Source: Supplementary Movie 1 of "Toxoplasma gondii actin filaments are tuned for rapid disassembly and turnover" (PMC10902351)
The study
The authors purify untagged, unlabelled actin (TgAct1) of the parasite Toxoplasma gondii from insect Sf9 cells and use fluorescence microscopy, biochemical assays and cryo-electron microscopy to study its filament behaviour and structure, with skeletal muscle actin for comparison.

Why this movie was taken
It is the basic real-time view of the purified actin; there are no cells. 16 µM TgAct1 monomers were mixed with polymerization buffer containing 2.5 mM MgATP and put in a sealed flow chamber at 37 °C. NEM-treated muscle myosin, which does not respond to ATP, coats the surface at low density to keep filaments in the imaging plane; methylcellulose is also present. The actin itself is not labelled: the grey-scale signal is 25 nM actin chromobody fused to EmeraldFP, which binds actin filaments. Single panel, epifluorescence, 100x objective. The methods give one image every 5 s for this assay; playback is 100 times real time. Image width 66 µm. No clock or scale bar is visible in the first and last frames.

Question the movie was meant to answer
What does purified TgAct1 do over time under these conditions, and how do the number, length and ends of any filaments behave?

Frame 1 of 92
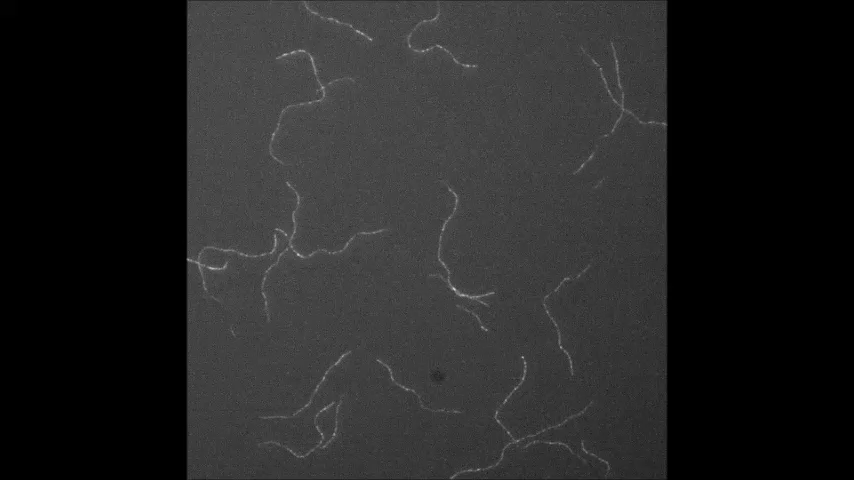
Purified TgAct1 has already assembled into long filaments, so nucleation and much early elongation came before this frame. Actin monomers carrying ATP join filament ends, usually faster at the barbed end. Hydrolysis and phosphate release then leave an older ADP-rich lattice that loses subunits more readily, typically from the pointed end. If the two ends differ enough, the filament treadmills. In *Toxoplasma*, actin turnover supports gliding motility and host-cell invasion, yet earlier work often described parasite actin as forming only short, unstable filaments. Here no cellular regulators were added, so the movie tests what the actin does by itself.

Well-separated filaments, many about 15–25 µm long, cross the field alongside a few short pieces, which could be newer filaments or partly captured ones. At roughly 370 subunits per micrometre, known from other actins, a 20 µm filament holds over 7,000 monomers. The Y- and X-shaped meetings are probably crossings or overlaps, since no branching factor is present. Bends may mark myosin tethers. The speckled signal fits sparse chromobody binding, and some ends fade, perhaps because new actin is not yet decorated or lies out of focus. One frame cannot show which ends grow or shrink.

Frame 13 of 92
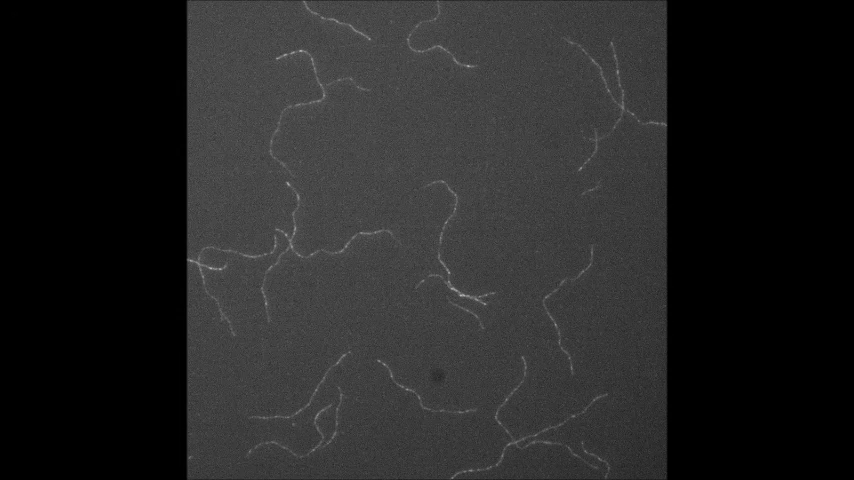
TgAct1 is still polymerizing, and growth is strongly one-sided. Over about 40 s, many filaments lengthen at one end by roughly 2–3 µm. Using the subunit spacing of other actins, that is about 20–25 subunits per second, so free ATP-actin is still well above the critical concentration of these ends. They are probably barbed ends, though nothing marks polarity here. The opposite ends mostly hold their place while the bends between stay fixed, so the filaments are adding subunits rather than sliding on the inactive myosin.

One exception is the filament running down from the crossed filaments on the left: its lower end barely moves, so assembly at an end can also idle.

A few non-growing ends retreat by up to about 1 µm, including that of a short filament near the centre which lengthens at its other end. This may be early treadmilling, with loss slower than gain.

Below the Y-shaped meeting, an apparently continuous arm has resolved into two filaments whose ends grow past one another, supporting overlap rather than branching. The short piece nearby also lengthens, so it is probably a young filament.

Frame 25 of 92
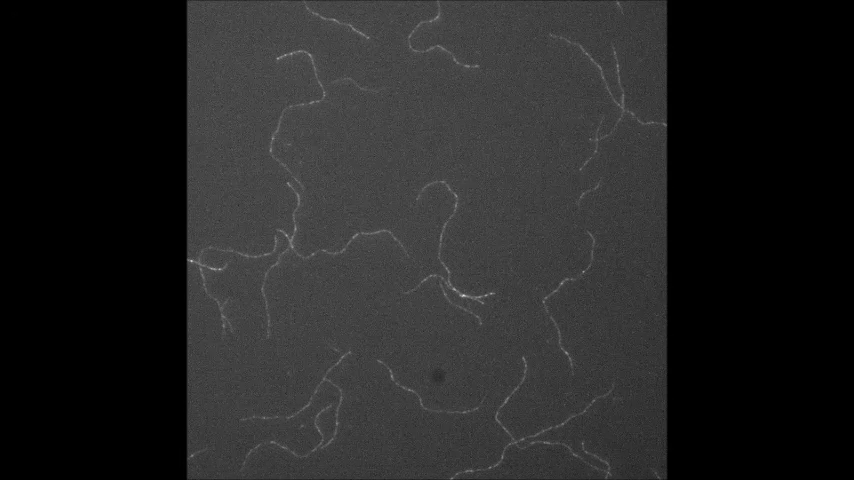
TgAct1 keeps elongating at a steady, one-sided pace. Most growing ends add about 2 µm over these 40 s, close to the earlier pace, so the free ATP-actin pool is not yet visibly limiting. The end turning down to the right of the crossed filaments on the left advances smoothly, without a clear pause, and the short piece at the right extends by nearly 2 µm. The idle lower end on the left has resumed growth at the common rate, so its stall was reversible.

Two short pieces appear in open space, one beside the long upper-left filament and one near the upper end of a lower-left filament. Each is only about 1 µm long when first seen, which fits recent nucleation, although a short filament landing from solution would look the same.

New tips are fainter than older stretches, probably because chromobody binding lags behind assembly, although loose tips may also drift out of focus.

Loss at the opposite ends remains small. The short filament below the central bundle gains a few micrometres at its upper end while its lower end recedes by about 0.5 µm, which strengthens the case for early treadmilling with net growth. The side filament at upper left now has a gap of almost 1 µm from its neighbour, arguing against branching, although dimming makes true shortening uncertain. Filaments appearing at the field edges probably grew in from outside.

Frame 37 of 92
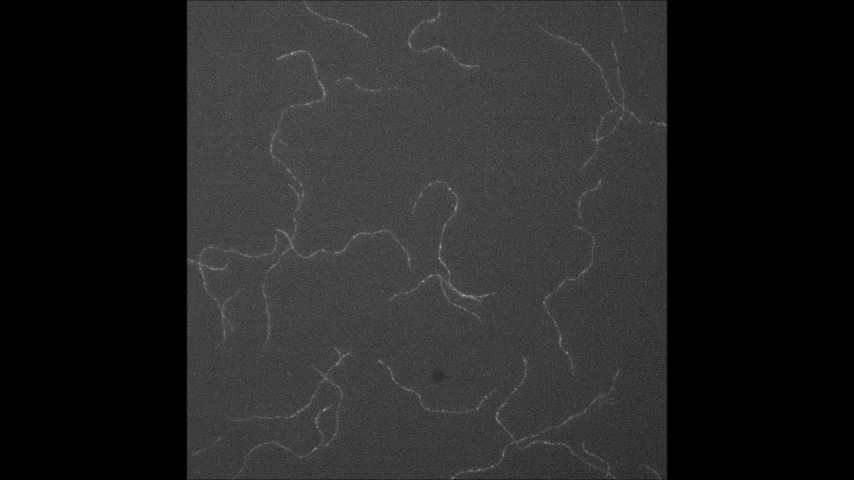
TgAct1 is still in steady, one-sided net growth. Most growing ends gain about 2 µm in 40 s, or roughly 18–20 subunits per second, so any depletion of free ATP-actin is too small to see. The new segments curve freely, with no sign of a preferred path.

The Y-shaped meeting at lower left has now become an X: the side filament's tip was its growing end, and it extended straight past its neighbour, ruling out a branch there. Two growing tips on the right approach each other almost end to end, but no joining is visible.

Treadmilling gains support. The isolated filament at upper left adds about 2 µm at its right end while its other end recedes by roughly 0.5–1 µm. The lower end of the filament beneath the central bundle also shortens again, so loss remains slower than gain, by about threefold or more. The short piece beside the long upper-left filament has lengthened leftward until it touches its neighbour, while the piece near the lower-left filament's upper end has shifted onto that filament. Such short pieces are active actin, whether nucleated here or captured from solution. A gap near the right edge could be breakage or defocus.

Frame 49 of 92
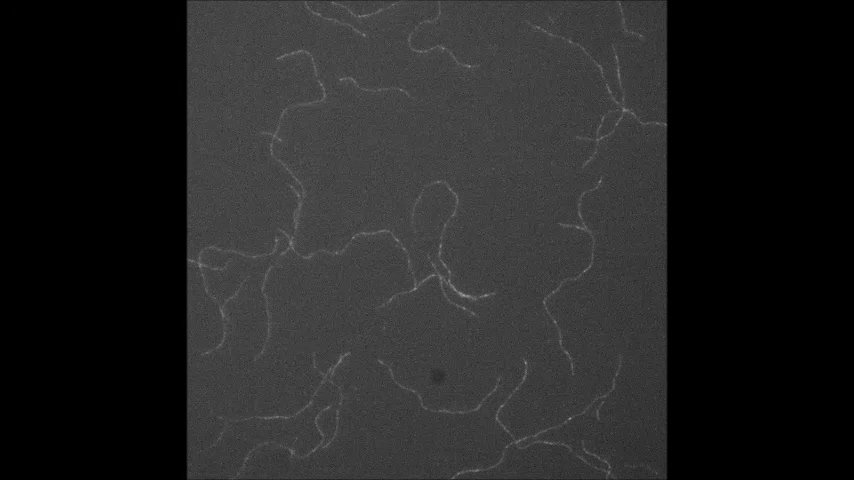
TgAct1 growing ends still add about 2–3 µm in 40 s, so the ATP-actin supply shows no visible depletion. Treadmilling with net growth is now clearer: the isolated upper-left filament gains about 2 µm at its right end while its left end loses roughly 0.5 µm. The filament beneath the central bundle likewise extends past the bundle at its upper end and recedes again at its lower end, as expected if ATP-actin adds at barbed ends and aged ADP-actin leaves pointed ends.

The right-hand tips that were approaching have passed each other, one projecting sideways by over 2 µm, so they did not anneal end to end. The short piece beside the long upper-left filament has grown across it, confirming a separate active filament. A filament at the top edge appears too quickly for growth alone, suggesting capture from solution. The gap near the right edge has closed, making the breakage I suggested earlier unlikely.

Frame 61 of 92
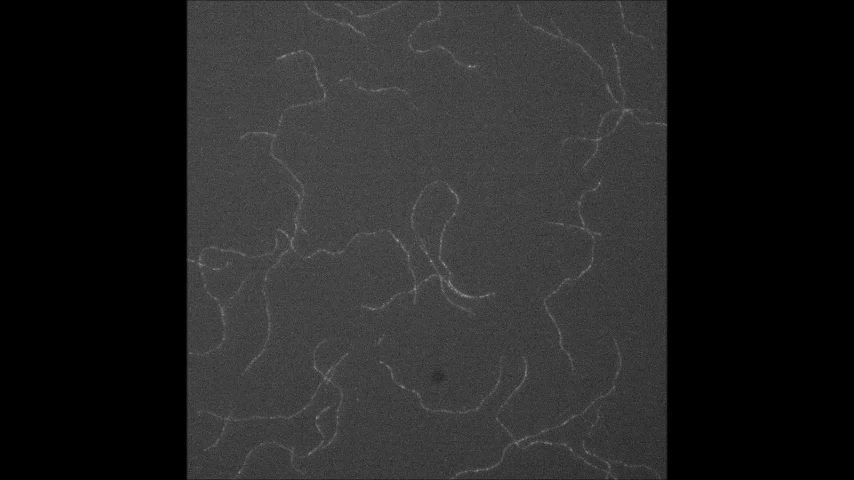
TgAct1 filaments keep elongating at roughly 2–3 µm in 40 s, so free ATP-actin still exceeds the growing ends' critical concentration without visible depletion.

Treadmilling is now clear in the small filament crossing the long one at upper left: its left end gains nearly 3 µm while its right end withdraws by up to 1 µm, almost back to the crossing. A short filament at lower right also extends downward by about 2 µm while its upper end recedes slightly. In such short filaments, continued exchange could replace most of the lattice, although gain still outpaces loss.

In the centre, the loop's free arm and the filament rising from the bundle have met and look continuous. Both are growing, probably barbed ends, and annealing normally joins a barbed to a pointed end, so overlap is likelier. The long neighbour has grown past its apparent junction, revealing another crossing. A short piece below stays about 2 µm long as its lower end advances and its upper end withdraws by similar amounts. Treadmilling near balance would do this, but a piece this short may also slip on its tethers, so I would not rely on it for a loss rate.

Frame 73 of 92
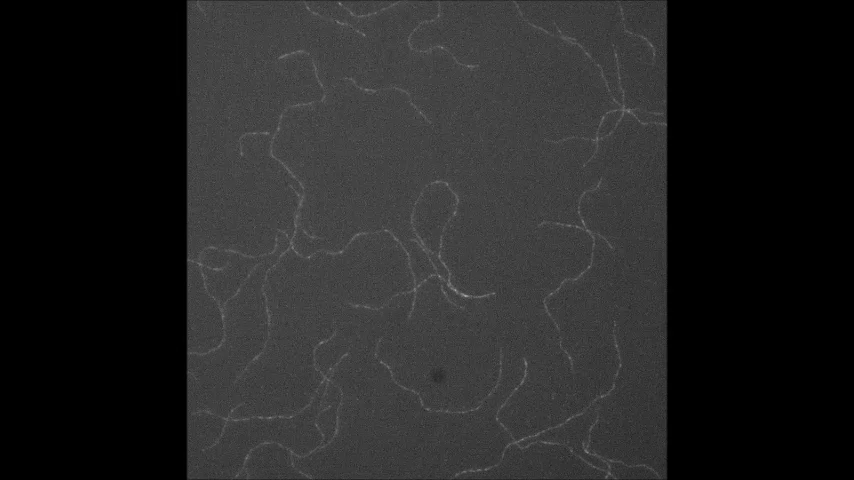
TgAct1 continues one-sided assembly at about 2–2.5 µm in 40 s at most measurable ends, so free monomer stays above the threshold of these ends.

The small upper-left filament gives the best treadmilling evidence yet: its left end turns downward and gains about 2.5 µm, while its right end withdraws by about 1 µm and clears the long filament it crossed. Its subunits need not slide; addition and loss at opposite ends shift its position. The isolated filament nearby behaves likewise. Beneath the central bundle, the trailing end recedes by perhaps 1.5 µm, although that end is dim.

The rising filament's tip now emerges beside the loop's arm, and the arm's own tip continues downward to the loop's stem. Both tips kept growing after they met, so they overlapped rather than annealed. Another apparent junction at lower left becomes an X as its tip grows through.

The short piece below the centre keeps adding actin at its lower end, which now comes close to the end of the curved filament, while its upper end recedes slightly. It is a treadmilling filament with net growth; whether the two will overlap or join is not yet visible.

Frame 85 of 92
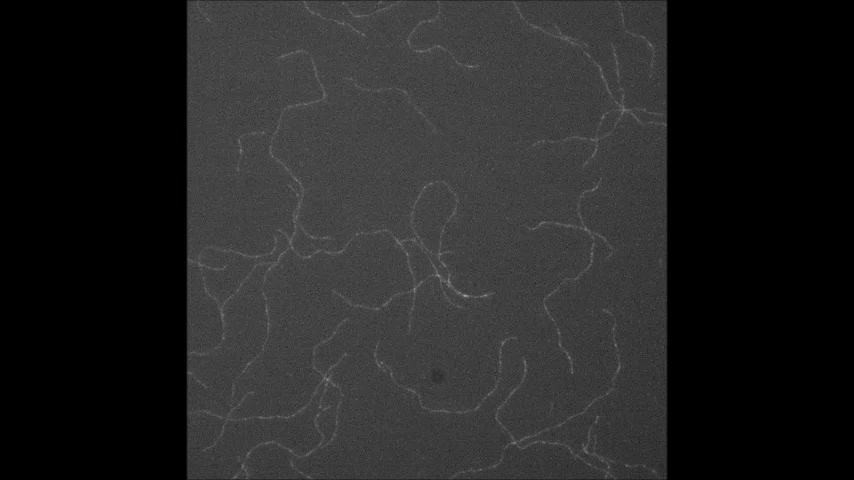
TgAct1 keeps elongating at about 2–3 µm in 40 s at most measurable ends, with no slowdown that would suggest the ATP-actin supply is running down. The filament reaching left beneath the central loop gains about 2.5 µm, and the large curved filament below it extends upward and turns by nearly 3 µm, while its other end stays nearly still. Many non-growing ends likewise hold their place, so turnover remains weighted toward gain.

The small upper-left filament continues to treadmill: its downward end gains about 2 µm while its right end loses roughly 0.5 µm.

The loop's growing arm has crossed its own stem and emerged on the far side by about 2 µm, so the filament now overlaps itself in a closed loop. The rising central filament's tip reaches the long filament to its left, and another growing tip meets a filament at far left. Since each meets the other filament's side, these are probably new crossings rather than branches or annealing.

At lower right, a short stub rises from the bundle and persists. It emerges about where the filament that had grown in from the right edge should have placed its tip, so it is probably that end turning upward rather than a new nucleus. Below the centre, the short piece has grown alongside the end of the curved filament, and the two remain resolved as parallel strands, which means overlap, not annealing.

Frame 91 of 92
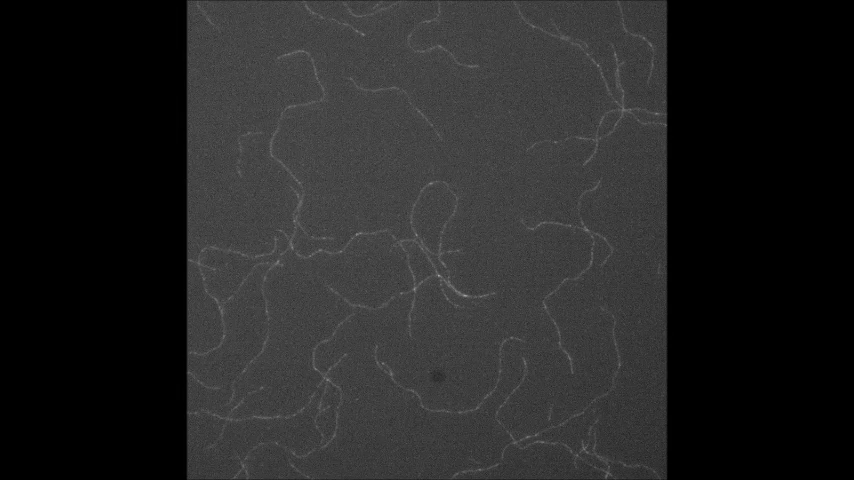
TgAct1 ends the movie still in net growth, adding about 1 µm at most clear growing ends in roughly 20 s. That is close to the earlier rate, so over about 5 minutes the ATP-actin pool never visibly approached the point where gain and loss balance.

The small upper-left filament keeps treadmilling, with its downward end advancing about 0.5 µm and its right end withdrawing slightly. The isolated filament nearby shows no measurable loss at its trailing end in this short interval, so loss there is intermittent.

The rising central filament's tip now emerges beyond the long filament it had met, supporting a crossing rather than a branch. The tip growing up from the lower-left crossing comes close to another filament's side. The lower-right stub lengthens by about 1 µm, as expected of a growing end. At upper right, a segment several micrometres long, with a side tip, appears against an existing filament between one image and the next. That is far too fast for elongation, so it is probably a filament captured from solution, not a branch.

Under these conditions, purified TgAct1 needs no added cellular factors to form long filaments that elongate mainly from one end. The faster-growing ends are probably barbed, but polarity was never marked.

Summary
Purified TgAct1 assembles into long filaments without added cellular regulators. In actins generally, ATP-actin adds fastest at the barbed end, then hydrolysis and phosphate release leave an ADP-rich lattice that loses subunits at the pointed end. Many filaments are already 15–25 µm long in the first frame, so early nucleation was missed. Over about 5 min, growing ends add about 3.2 µm per minute (roughly 20 subunits per second) with no marked slowdown; one end idled for the first 40 s or so, then grew at the same rate. Opposite ends hold still or recede, the clearest at about 1.2 µm per minute (7 subunits per second). From about 2 min, short filaments clearly gain at one end and lose at the other, and by 4 min the small upper-left filament has cleared the long one it originally crossed. Bends between the ends stay fixed, so the filaments exchange subunits rather than slide. Several Y-shaped meetings become crossings as tips grow through, and the central loop's tip crosses its own stem. New filaments appear throughout; some land in a single step, while others start near 1 µm and could be nucleated or captured.

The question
The movie answers this partly. It clearly shows long, persistent TgAct1 filaments growing mainly from one end (frames 1–91). Treadmilling with net growth is well supported for several filaments (frames 49–91), including the filament beneath the central bundle, whose trailing end loses about 5.5 µm overall. Visible polymer rises about 1.8-fold in total length, but entry and capture prevent a nucleation rate. I saw no convincing severing, annealing or catastrophic shortening. End polarity is unmarked, the first assembly is missed, and gain and loss never balance across the population, so steady-state treadmilling and critical concentration remain unanswered. Steady growth shows only that free actin stayed above the growing ends' threshold, not that it was plentiful.

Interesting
First, elongation is slow for 16 µM actin: muscle actin on NEM-myosin adds about 11 subunits per µM per second (PMC4375888), which would predict over 170 per second. A critical concentration near 7 µM has been reported for TgAct1 barbed ends (PMC11786770), but that explains only part. If free actin was still near 16 µM, 20 subunits per second implies association near 2 per µM per second, so binding itself is probably slow too. I am confident of the measured rate, less so of this split. Measuring growth across known monomer concentrations would separate rate constant from threshold.

Second, trailing ends differ: some stay put for 5 min while others recede by micrometres, and the isolated upper-left filament loses actin in bursts. This is odd, because a reported pointed-end critical concentration of 75–90 µM (PMC11786770) predicts loss from every pointed end here. Paused pointed ends are known in other actin (PMC4375888); filament age, nucleotide state or myosin tethers could also hold them. The difference is fairly certain, though dim ends blur the measurements. Varying myosin density and phosphate, with end tracking, would test it.

Third, chromobody signal per micrometre falls by about 44%, yet total signal on filaments stays nearly constant while polymer length rises about 1.8-fold. That fits a nearly fixed amount of bound probe (25 nM added) spreading over more polymer, better than bleaching alone. I am moderately sure, since bleaching and fresh binding could happen to cancel. Varying exposure and probe concentration would distinguish these, and would check whether the probe alters turnover.

